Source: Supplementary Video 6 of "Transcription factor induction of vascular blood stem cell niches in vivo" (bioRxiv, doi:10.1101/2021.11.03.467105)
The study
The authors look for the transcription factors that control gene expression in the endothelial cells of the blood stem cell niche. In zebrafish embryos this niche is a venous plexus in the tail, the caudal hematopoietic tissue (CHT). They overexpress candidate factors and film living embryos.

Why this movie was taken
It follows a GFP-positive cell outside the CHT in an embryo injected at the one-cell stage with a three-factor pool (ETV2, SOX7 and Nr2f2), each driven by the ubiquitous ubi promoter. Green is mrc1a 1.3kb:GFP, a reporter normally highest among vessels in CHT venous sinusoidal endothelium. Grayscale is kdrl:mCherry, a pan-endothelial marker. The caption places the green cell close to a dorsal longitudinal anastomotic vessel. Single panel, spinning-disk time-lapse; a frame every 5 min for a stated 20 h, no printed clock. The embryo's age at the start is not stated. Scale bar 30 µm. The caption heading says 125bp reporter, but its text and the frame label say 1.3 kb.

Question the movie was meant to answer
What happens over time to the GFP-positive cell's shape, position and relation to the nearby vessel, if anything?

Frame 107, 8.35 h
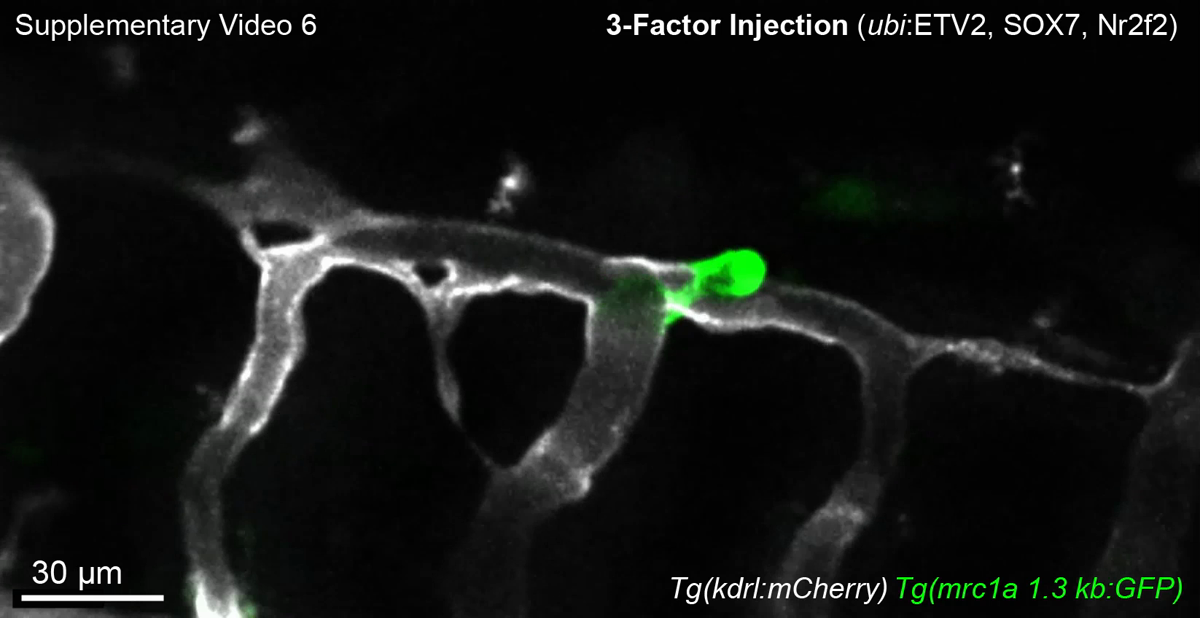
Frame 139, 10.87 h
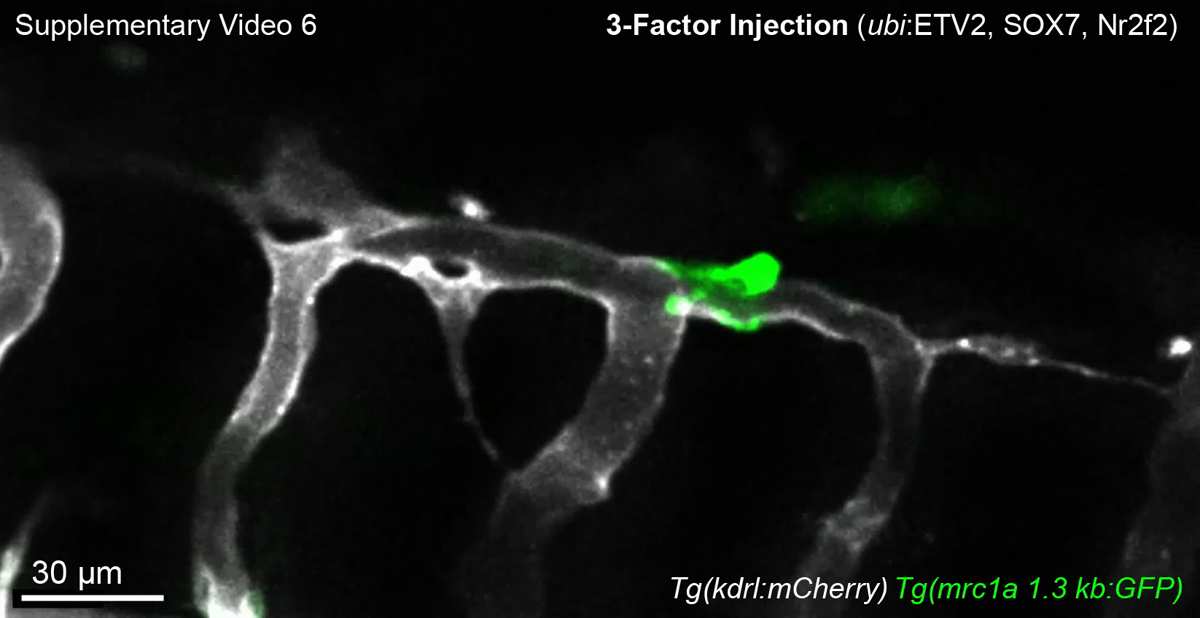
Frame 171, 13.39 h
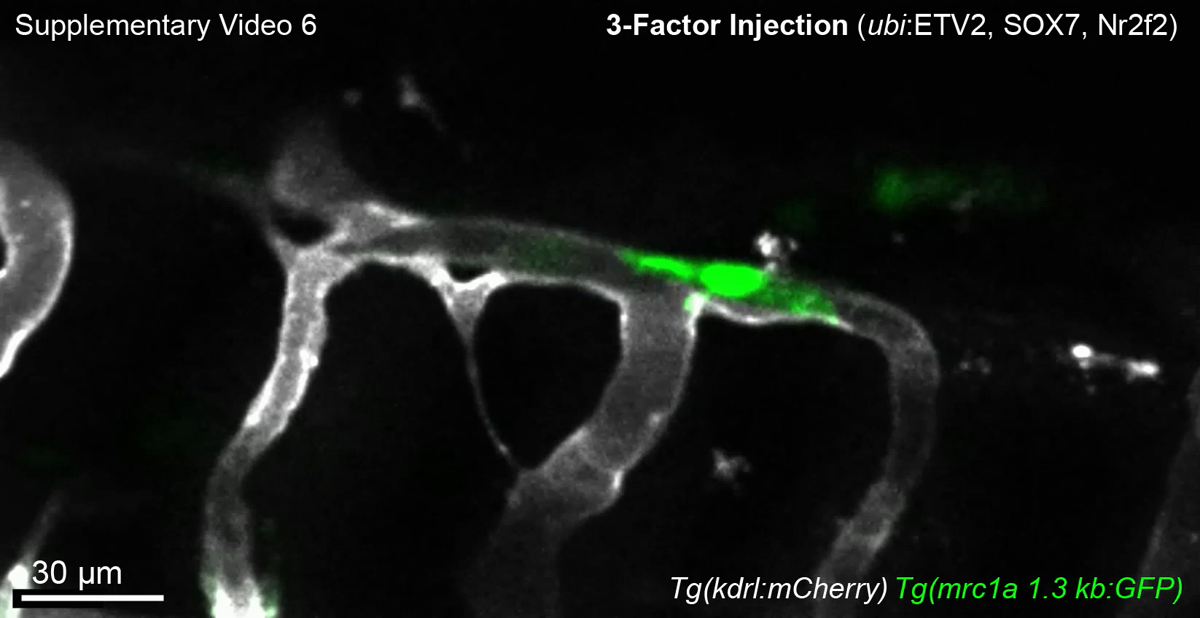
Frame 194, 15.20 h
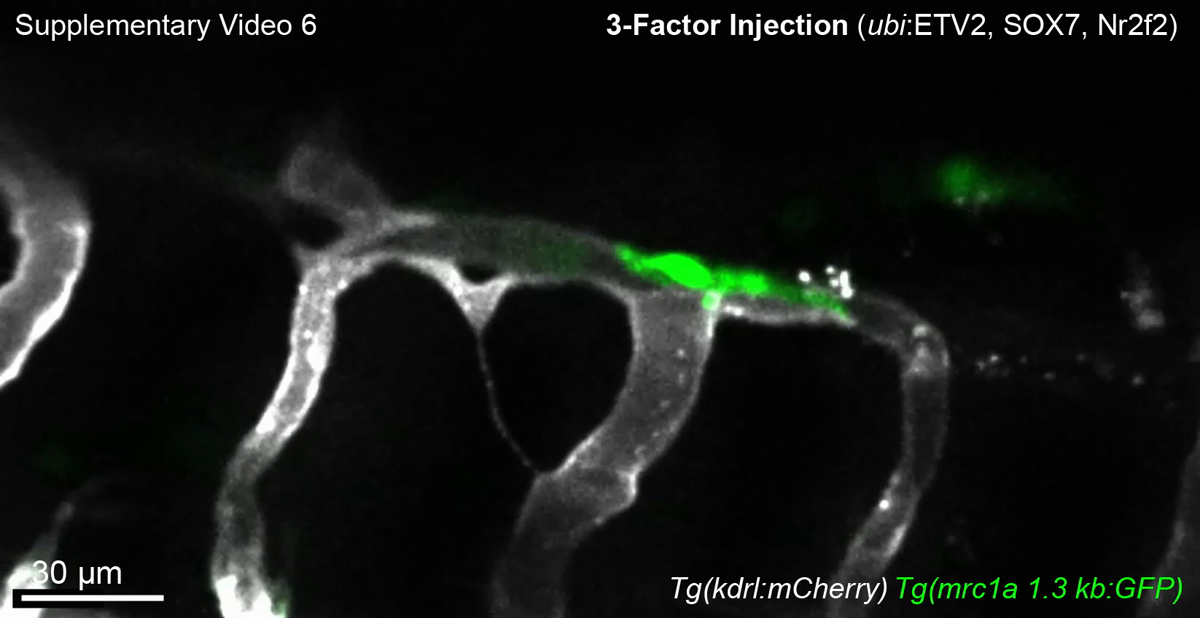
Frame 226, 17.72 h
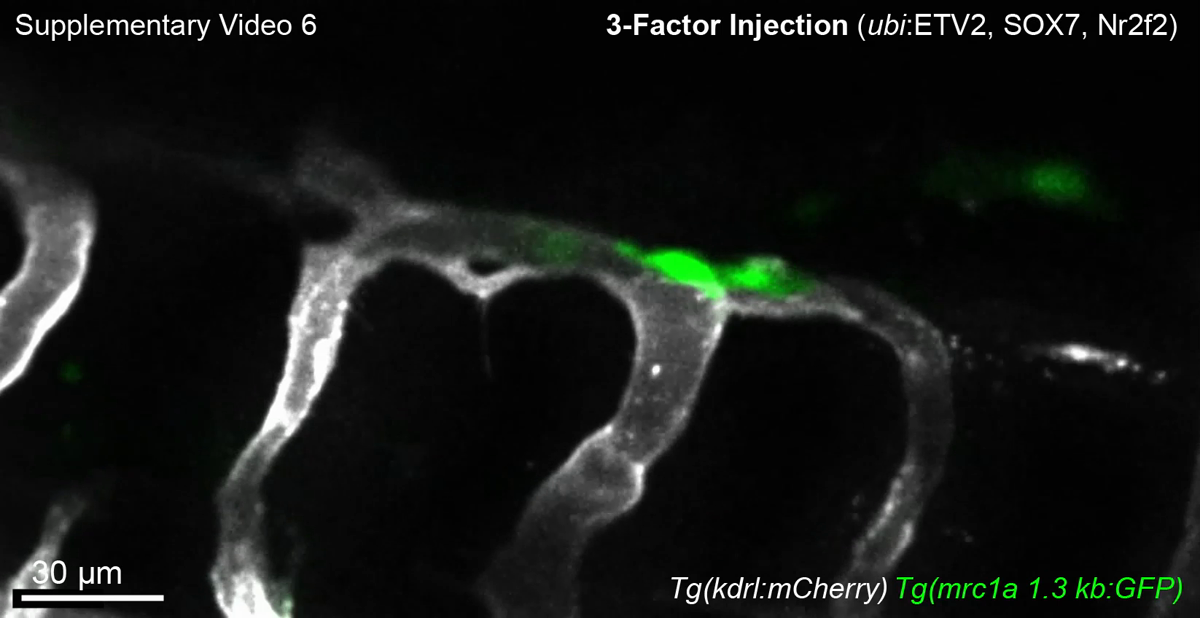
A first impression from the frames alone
Rounded reporter-positive cell flattens along the DLAV where the host's upper wall is missing. Frames: GFP spreads to both walls by about 10 h, the bulb sinks flush, and the cell reaches about 47 µm by 13.4 h. The host kdrl:mCherry upper wall is absent along it and returns where the trailing side later withdraws. Inference: the cell becomes part of an established, lumenised vessel while itself showing almost no kdrl:mCherry, so niche-enhancer activity and wall-like shape may be separable from the pan-endothelial marker. Known: forced Etv2 can turn other zebrafish cells toward endothelium; this movie has no control.

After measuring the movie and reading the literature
Reporter-positive cell flattens into a vessel's wall
In one zebrafish embryo given three blood-vessel transcription factors, one rounded cell on a small vessel flattens into its upper outline, and the red vessel marker dims where the cell lies and is seen again where it pulls back, while the cell itself shows little of that marker.

What the main claim needs first: optical sections, junction and lumen markers, tracked host cells and lineage. None is available in this single-view movie, so lumen contact, displacement of host cells and the cell's origin are untested. The count is one cell in one embryo.

What is seen is a rounded reporter-positive cell on a dorsal longitudinal vessel becoming a flat part of its upper outline. Its length rises from 25 µm at frame 118 to 48 µm at 171 and 51 µm at 194, then falls to 37 µm. The first reader's numbers hold.

Host mCherry at first continues beneath the bulb. As the cell flattens, between about 9 and 12 h, the band under it falls from 60 to 16, below the 34 of GFP-free columns, while the lower wall stays clear. To the left, a bright host patch falls from 196 to 23; green lies over it while mCherry is still 116, and then mCherry collapses. To the right, mCherry is 18-23 under the cell and 59-75 after it withdraws. Bright green and bright grey coexist elsewhere, which argues against the display hiding the grey.

Several measurements go the other way. Peak mCherry under the cell is 53-68 again after frame 172. On the right the fall is only from 37 to 22, and the return is interrupted by green and by red debris. GFP-free upper wall fades too, from 109 to 55 over the movie. A thin host layer or an outside position therefore remains possible. I give wall membership about 65% and displacement about 40%.

The claim that enhancer activity and wall shape separate from the pan-endothelial marker is weaker still. Of two integrating cells examined, this one is mCherry-poor and the one in Video 3 is clearly mCherry-positive. The paper states and shows co-expression in ectopic cells. Fig. 3b and ED Fig. 8d contain green stretches with little visible magenta, so the cell may not be unique, but mosaic transgene expression, a low-kdrl state or display scaling would each suffice.

The paper already reports integration. Etv2-driven conversion and integration was published in PMC3708712, and displacement among normal endothelial cells in PMC6294260. What is left as new is the local dimming and reappearance of host marker around one ectopic cell: a new case of a known kind. A z-stack with a junction marker and angiography would decide it.

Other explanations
1. Display artefact: green covers grey. About 10%. Against: about 313 px per frame have GFP>60 together with R>100; a dim green patch upstream keeps R 34-37; at frame 1 R is about 100 in the cell's saturated pixels. For: in the cell's tail R falls as GFP rises, and the dim patch tests only weak GFP.

2. Cell flattened on the outside over a thin or displaced host layer, like a mural cell. About 30%. For: no lumen or junction test; peak R of 53-68 under GFP after frame 172. Against: median in that band is 16-22, below the 34 of GFP-free columns.

3. Host endothelial cell always in the vessel, mosaic or silenced for kdrl:mCherry, rounded and then re-spread. About 20%. For: the cell already touches the vessel at frame 1. Against: mCherry runs beneath it early.

4. Venous or lymphatic-like state with low kdrl, or mCherry not yet accumulated. About 40%; a possible cause of the low signal, compatible with the best reading. Not separable here.

5. Bleaching or focus. About 10%. For: GFP-free upper wall falls 109 to 55 over the movie. Against: the gap follows the cell and signal is seen again on the right.

Percentages overlap.

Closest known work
NEAREST: PMC3708712 (passages opened): Etv2 turns zebrafish fast muscle into endothelium that changes shape and integrates into vessels carrying flow. Same: forced Etv2, shape change, integration. Differs: cells are identified by kdrl:GFP; the passages read describe no low-kdrl cell taking the place of a host wall segment. They do say maintained Etv2 may be toxic or revert mature intersomitic vessels to a kdrl:GFP-negative state, a lead for the low mCherry.

PMC6294260 (passages opened): venous endothelial cells displace arterial ones in intersegmental vessels. Same: displacement within a live vessel. Differs: normal cells from the vein, flow-driven.

PMC6119192 (abstract only): junction-based lamellipodia in endothelial rearrangement; a possible mechanism, untested here.

LEFT AS NEW: only the local dimming and reappearance of host kdrl:mCherry around one ectopic reporter-positive cell. Searches 25-27, 31-34 and 39 gave nothing closer; this is a limited search.

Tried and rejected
An edge correlation between the host patch and the GFP front gave 1.0, but both edges share one GFP threshold, so it is built in and not used. Gap length before frame 118 counts the bulb outside the wall. mCherry height fell under GFP from 9-11 to 4-5 µm, but GFP-free columns also gave only 3-8 µm, so it does not discriminate and is not relied on. Simple green-over-grey covering, repeated frames and frame-wide fading were checked; fading contributes but does not explain a gap that follows the cell.

